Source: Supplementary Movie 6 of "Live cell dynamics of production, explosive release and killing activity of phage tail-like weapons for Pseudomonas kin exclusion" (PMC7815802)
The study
The authors study R-tailocins, phage tail-like particles encoded in the genomes of plant-associated Pseudomonas, and ask what part they play when closely related strains compete. The main strain is Pseudomonas protegens CHA0, whose genome encodes two R-tailocins and two prophages.

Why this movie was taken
It films wild-type CHA0 mixed 1:1 with a related strain, P. protegens Pf-5, without the DNA-damaging drug mitomycin C that is used elsewhere to induce tailocins. Companion movies use CHA0 mutants. Pf-5 carries the fluorescent marker mTurquoise2 (blue); CHA0 is not blue and appears dark grey in phase contrast. Tailocins are not labelled here. Left: phase contrast with the blue channel overlaid; right: blue (CFP) channel alone. Cells are on an agarose patch with minimal medium at 22 °C. Epifluorescence, one image every 5 min; the printed clock (time post contact) runs from 60 to 325 min. Scale bar 5 µm. White arrows, where present, were added by the authors.

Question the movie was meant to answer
How do cells of the two strains fare over time when they grow side by side without artificial induction?

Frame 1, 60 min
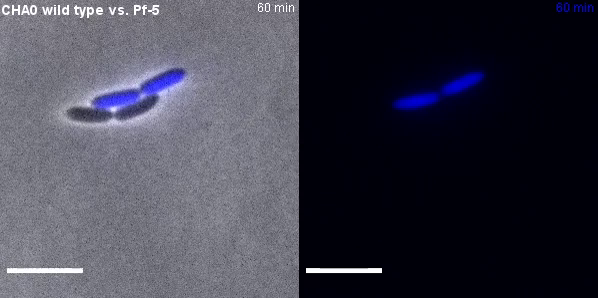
Two closely related soil pseudomonads sit flank to flank here, and the experiment asks whether either harms the other without a drug to provoke it. CHA0 encodes two R-tailocins, which are headless, contractile phage-tail particles. In other pseudomonads, DNA damage or occasional spontaneous induction switches on such gene clusters; the particles assemble in the cytoplasm, and holin and endolysin then burst the producer to free them. A released particle typically binds lipopolysaccharide on a susceptible relative, contracts its sheath and drives its tube through the envelope, collapsing the membrane potential. Attack therefore costs the producer its life but may spare its immune kin. With no mitomycin C, any lysis would have to arise spontaneously or be provoked by the neighbour, and CHA0's prophages could also cause it.

At 60 min both strains look intact. Two Pf-5 cells retain mTurquoise2 throughout their cytoplasm, so their envelopes are not leaking protein, and two unlabelled CHA0 cells remain phase-dark, meaning their contents are still dense. All are smooth rods about 3 µm long. Each strain's pair lies end to end, probably as sisters from a recent division. The strains touch directly, so a released particle would have almost no distance to diffuse.

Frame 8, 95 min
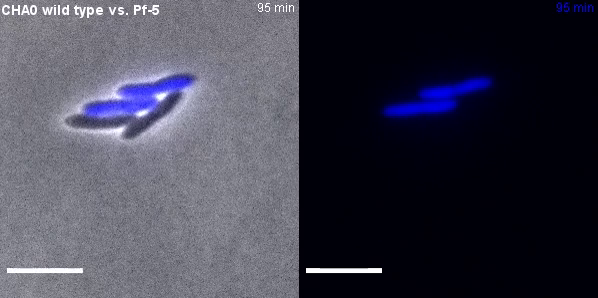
Both strains are growing unhindered and at similar rates. In 35 min each of the four rods lengthens steadily from about 3 to nearly 5 µm; for Pf-5 that is a 1.6- to 1.7-fold gain, a doubling in about 50 min. Sustained wall synthesis and elongation require an energised membrane, so neither Pf-5 cell behaves like the victim of a tailocin strike, which would be expected to stop growing quickly. Pf-5 also keeps its mTurquoise2 inside.

One Pf-5 cell now narrows at midcell, with mTurquoise2 dipping there: a division septum is probably closing, driven by an FtsZ ring. The other shows at most a slight dip.

Because the rods push against neighbours while confined on the agarose, the Pf-5 sisters slide past one another until they overlap, and the CHA0 pair buckles at its junction. This looks like growth pressure rather than motility. Both CHA0 cells remain dense and whole, although a cell assembling tailocins could look normal until it bursts.

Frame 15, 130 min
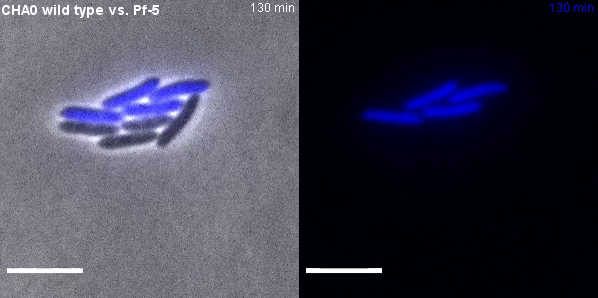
Both strains have now completed a division without losing a cell, so two Pf-5 and two CHA0 rods have become four of each. The Pf-5 cell already constricting at 95 min separates first, by about 105 min, and the other follows within 5 to 10 min. Both CHA0 rods split at about the same time. DNA replication, segregation and septation are therefore running at similar rates in the two strains, with no sign so far of the division block that a strong SOS response often causes.

The daughters then elongate to nearly 4 µm. New poles slip past one another, and one CHA0 daughter swings alongside its neighbour, folding the chains into a compact patch. This keeps several CHA0 and Pf-5 cells in contact.

mTurquoise2 dims slightly in all four Pf-5 cells at the last time point, so focus is likelier than leakage. The CHA0 daughter enclosed between neighbours looks paler than its kin, perhaps from their phase halos; early loss of contents cannot be excluded.

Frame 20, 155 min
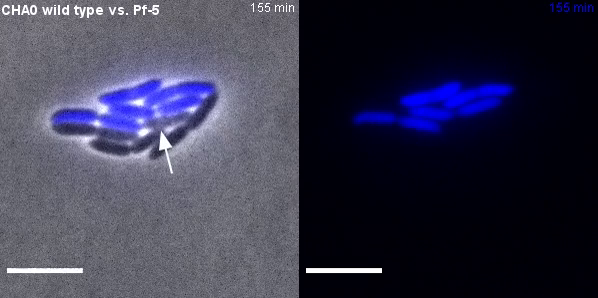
One CHA0 cell is now losing its contents: the daughter enclosed between Pf-5 and its own kin, marked by the authors' arrow, fades sharply between 150 and 155 min to a patchy grey outline. It was already pale at 130 min, so early loss of contents remains possible, although the abrupt fading suggests lysis within about one 5 min interval. Holin and endolysin produced during spontaneous tailocin or prophage induction could do this, and would make the cell a producer releasing particles among its neighbours. Neither particles nor cause are visible, so an attack by Pf-5 is not excluded.

The other cells keep dividing. Two Pf-5 cells split by about 150 min, and the remaining two are constricting or separating at 155 min. Intact CHA0 rods also divide, so the loss is individual rather than strain-wide. mTurquoise2 brightens in Pf-5, arguing against leakage; its cells beside the fading one show no harm yet.

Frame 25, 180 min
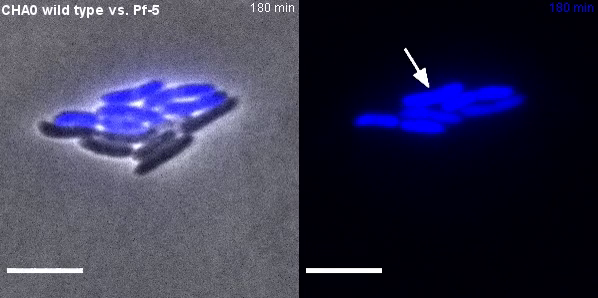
Growth of the two strains has diverged, and this is the first visible hint of harm to Pf-5. Six of the eight Pf-5 cells barely lengthen in 25 min, including the upper pair the authors now mark, while two lengthen by roughly 40 to 50%, matching the earlier rate. Those two are sisters from a division at about 150 min, and they lie directly against the burst CHA0 cell, so the cells closest to it are the ones still growing. Intact CHA0 rods keep elongating and complete a division beside the remnant of their lysed sibling, so nutrient shortage is an unlikely explanation.

Stalling soon after that lysis fits tailocins dissipating the membrane potential of Pf-5 while sparing immune kin, but a pause just after division or other toxins could contribute.

mTurquoise2 brightens in several stalled cells, notably the outlying one, and stays dimmer in the two growing ones. Reporter already made probably keeps maturing without dilution by growth; focus may add to this. A bright Pf-5 cell is therefore one that retains its protein, not necessarily a healthy one. The marked Pf-5 cells have not visibly lysed.

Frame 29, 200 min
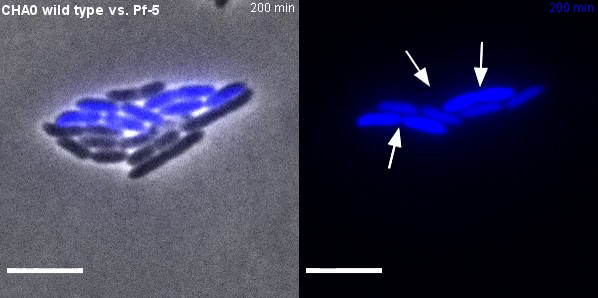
Two Pf-5 cells now lose their envelope integrity, and the damage falls on cells that had already stopped growing. The marked pair keeps its mTurquoise2 through 190 min and both have lost it by 195 min, yet the rods stay fairly dense in phase contrast. Loss within 5 min while neighbours stay bright points to protein escaping through a breach, not bleaching, and the remaining density suggests that much of the other contents is still inside.

This comes about 40 min after the CHA0 lysis. A tailocin tube is thought to pass ions rather than proteins, so strikes could first de-energise Pf-5 and stop its growth, with the envelope failing later. A lytic toxin, or a Pf-5 prophage induced in both cells, would also fit.

Four other bright Pf-5 cells remain stalled, and the authors now mark them too. The two dimmer growers, however, have divided into four. As these sisters lay against the burst CHA0 cell, distance or shielding is a poor explanation for their escape; a tolerance shared by the two sisters, or chance, fits better. CHA0 keeps elongating and dividing, consistent with immune kin.

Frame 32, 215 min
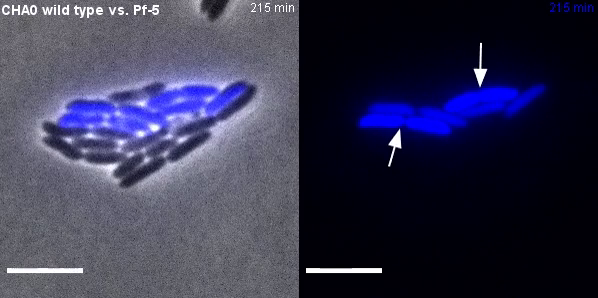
No further Pf-5 cell loses its envelope over these 15 min, and the strain remains split between arrested cells and growers. The four bright, marked Pf-5 cells stay almost the same length yet keep their mTurquoise2, so growth arrest can outlast 30 min without protein leakage. That fits de-energised membranes with an envelope still closed, although the movie does not measure membrane potential.

The dimmer Pf-5 cells that can be measured lengthen by about 20%, near the earlier rate, so no fresh arrest is evident. A contractile tailocin fires only once, so one burst may already be spent, with particles adsorbed to the first victims or debris; resistance or a temporary tolerance in these growers is also possible.

CHA0 keeps growing: its longest rod divides by about 210 min and the daughters separate. The emptied Pf-5 pair persists as unchanging, still fairly dense rods, so their envelopes and some contents have not dispersed: leakage left remnants rather than complete disintegration.

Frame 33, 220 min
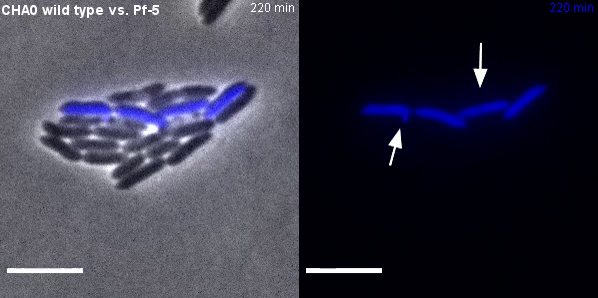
All four remaining growth-arrested Pf-5 cells are breached within this 5 min, so arrest was a stage before envelope failure rather than a stable state. Both marked pairs go from intense mTurquoise2 to almost none, and four dimmer Pf-5 neighbours that keep theirs rule out a focus change. The two pairs do not empty equally: the pair inside the patch is already grey and patchy, while the pair at the colony edge is still nearly as dense as before. Soluble protein therefore escapes first there, with most of the cell mass left behind. A small mTurquoise2 speck where one pair met may be trapped residue.

All six Pf-5 cells that stalled by 180 min have now failed, and none of the growers' lineage has. This outcome fits lethal hits soon after the CHA0 burst, about 65 min earlier, with delayed envelope failure. Near-simultaneous failure in two separate pairs suggests a shared timer, perhaps damage dating from the same moment; induction of Pf-5's own lysis genes could also be timed this way, although abrupt disintegration is not what the edge pair shows.

Surviving Pf-5 shows no clear new arrest, although 5 min is too short to judge growth. Intact CHA0 cells remain dense.

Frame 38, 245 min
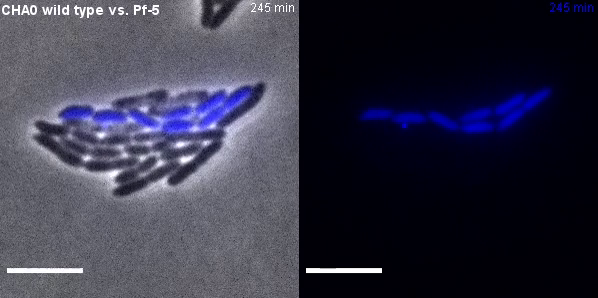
The surviving Pf-5 lineage is fully viable: its four cells complete another round of division while touching their dead kin. Septa appear by about 230 min and daughters separate over the next 10 to 15 min, giving eight mTurquoise2-filled rods, the last pair only just parting. The cycle is about 45 min, close to the pace before the CHA0 burst, and none stalls or leaks. This argues against delayed, sublethal damage in these cells and against a lasting toxin acting on all Pf-5. It fits a single-use weapon whose particles are already fired or adsorbed, though resistance would look the same.

The dead Pf-5 cells meanwhile decay at different speeds. The edge pair that lost its mTurquoise2 by 220 min fades from a dense rod to a pale outline over about 25 min, so the rest of its contents leaves well after the soluble reporter. The pair breached at 195 min still looks fairly dense 50 min later. The mTurquoise2 speck remains, consistent with trapped residue.

Intact CHA0 also grows, its outermost rods lengthening by about a third, with no new burst visible. Without another producer lysing, both strains can simply keep growing side by side.

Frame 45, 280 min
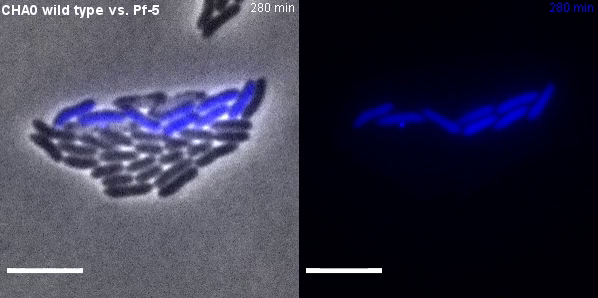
With no new lysis in either strain, CHA0 is turning its early kill into a clear lead in numbers. Its outer rods divide by about 250 to 255 min and others follow, so about 25 densely filled CHA0 cells now face eight living Pf-5 cells, roughly three to one. The trade explains this: one CHA0 cell of four was lost, against six of the eight Pf-5 cells present by about 155 min, and the survivors' lineages on both sides then kept growing.

All eight Pf-5 rods lengthen by roughly 30 to 50% and keep their mTurquoise2. The outermost one appears to be constricting, but no division is clearly complete. This elongation may be slightly slower than at the start, perhaps from crowding or nutrient use; unlike the earlier victims, no Pf-5 cell stalls.

Growth pressure tilts the Pf-5 cell at the far tip and slides a new CHA0 daughter beneath its relatives. Continued contact without killing argues against a contact-triggered weapon and supports damage dependent on rare CHA0 lysis.

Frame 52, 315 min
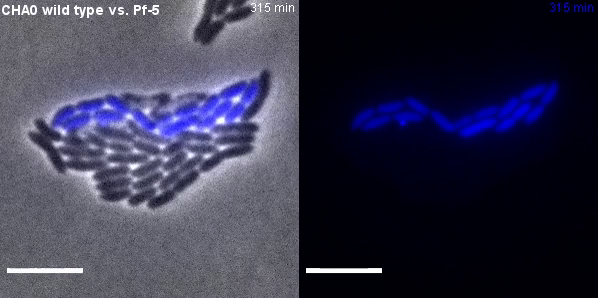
Both strains go through another round of division with no new lysis, and CHA0's lead in cell number narrows from about three to one to just over two to one. Much of this is timing: the eight Pf-5 rods were all long and undivided at 280 min, and most now split. The outermost separates into daughters by about 300 min, and others follow through 315 min; at least one beside the CHA0 patch is still long and undivided. All retain mTurquoise2. CHA0's edge rods divide over the same period, one by 300 min and its neighbour by about 315 min, while CHA0 as a whole gains only about a quarter in number.

Pf-5's cycle has lengthened from about 45 min to roughly 55 to 70 min, supporting the slowdown suspected earlier. CHA0's edge cells also take about 45 to 65 min, so crowding or local nutrient depletion probably contributes more than lingering toxicity.

These Pf-5 cells have now divided three times since the CHA0 burst, making delayed damage unlikely. Without a second CHA0 lysis, however, the movie cannot tell whether they are resistant or were simply missed. The dead Pf-5 rods remain as grey remnants among the living cells.

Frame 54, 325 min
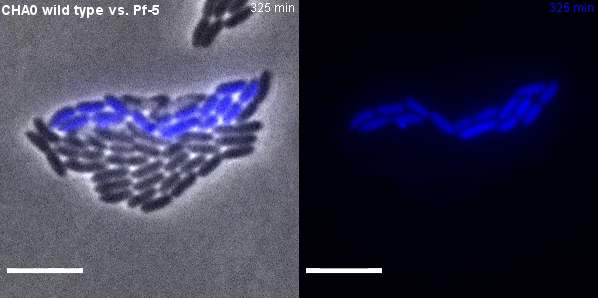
Both strains simply keep growing through these last 10 min. CHA0's edge rods lengthen slightly, and the living Pf-5 cells all keep their mTurquoise2, so their envelopes remain closed. Near the far tip, one Pf-5 daughter pivots away from its sisters and now lies at an angle to them, probably buckled outward by growth pressure from the packed cells around it. Some CHA0 cells inside the patch look paler than those at the edge but stay whole and do not fade further, so crowding probably explains this better than another lysis.

The outcome is one visible CHA0 loss, six Pf-5 deaths and a CHA0 majority of just over two to one (about 33 cells to 15), without elimination of Pf-5. This fits rare, spontaneous release of tailocins that harms susceptible neighbours and spares kin. Unlabelled particles and a single burst cannot establish the cause here, but the companion movies point to one of the two tailocins: CHA0 able to make only tailocin #1 lyses and Pf-5 cells beside it then empty, whereas lysis of CHA0 with only tailocin #2 leaves Pf-5 growing. Other work finds Pf-5 sensitive to purified tailocin #1, which recognises its O-polysaccharides, and unaffected by tailocin #2 (PMC9213528).

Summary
P. protegens CHA0 and Pf-5 grow side by side until a CHA0 cell bursts; losses in Pf-5 follow. From 60 to about 150 min both strains elongate and divide at similar rates, doubling in about 50 min. Between 150 and 155 min one CHA0 cell enclosed between Pf-5 and its kin loses its contents. By 180 min six of the eight Pf-5 cells have almost stopped growing, though they keep their mTurquoise2. Two lose it between 190 and 195 min and four between 215 and 220 min. Some of these rods stay dense at first and fade only later. The other two Pf-5 cells, sisters lying against the burst cell, keep dividing, as do the intact CHA0 cells.

This fits a costly, kin-sparing weapon: one CHA0 cell lyses and releases tailocins, which bind susceptible neighbours, fire once and de-energise the membrane, with envelope failure later. Tailocins and membrane potential are not visible, so that mechanism is inferred. After 220 min no further lysis is evident. Both strains grow more slowly, and CHA0's lead goes from about three to one at 280 min to just over two to one at 325 min.

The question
Without induction, both strains initially thrive, then Pf-5 suffers far more: six Pf-5 cells die against one visible CHA0 loss. Pf-5 is reduced, not eliminated, and its survivors divide repeatedly beside CHA0. The movie answers how the cells fare clearly for this one microcolony. The 155 min frame shows the CHA0 loss, 215 min the arrested, still-bright Pf-5 cells, 245 min their remnants beside dividing survivors, and 325 min the remaining CHA0 majority. It answers why only partly. The companion movies narrow it: after CHA0 with only tailocin #1 lyses, most Pf-5 cells empty within about 20 to 35 min and two survive; when CHA0 with only tailocin #2 lyses, Pf-5 grows on. Both mutants lack the prophages. Published tests agree that tailocin #1, not #2, acts on Pf-5, through its O-polysaccharides (PMC9213528). Tailocin #1 is therefore the likely cause here; replicate microcolonies would show how often this happens.

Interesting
1. Pf-5 arrests first, loses soluble protein 40 to 65 min after the CHA0 burst, and in one pair loses the rest of its density only over a further 25 min. Adjacent cells fail in the same 5 min interval. Tailocin damage may set a delayed failure, or Pf-5 may trigger its own lysis genes. The order is clear; its cause is uncertain. Purified tailocin #1 with membrane-potential and propidium iodide dyes, on Pf-5 with and without its lysis genes, would separate these.

2. The two Pf-5 cells that never stall are sisters and lay directly against the burst CHA0 cell, so shielding by distance is unlikely. They may share a tolerance by descent, be heritably resistant through altered O-polysaccharide, or have been missed by chance. In P. syringae some genetically susceptible, metabolically active cells survive tailocins (PMC8092213). Survival and position are certain; the reason is open. Re-exposing survivors to purified tailocin #1 and comparing their lipopolysaccharide would tell.

3. The CHA0 cell that bursts was enclosed and touching Pf-5. Contact or Pf-5 products might provoke induction, but in the tailocin #2-only movie a CHA0 cell surrounded by its own kin also lyses, so contact is not required. My confidence in provocation is low. A tailocin-promoter reporter could compare lysis rates with and without Pf-5, across many microcolonies.

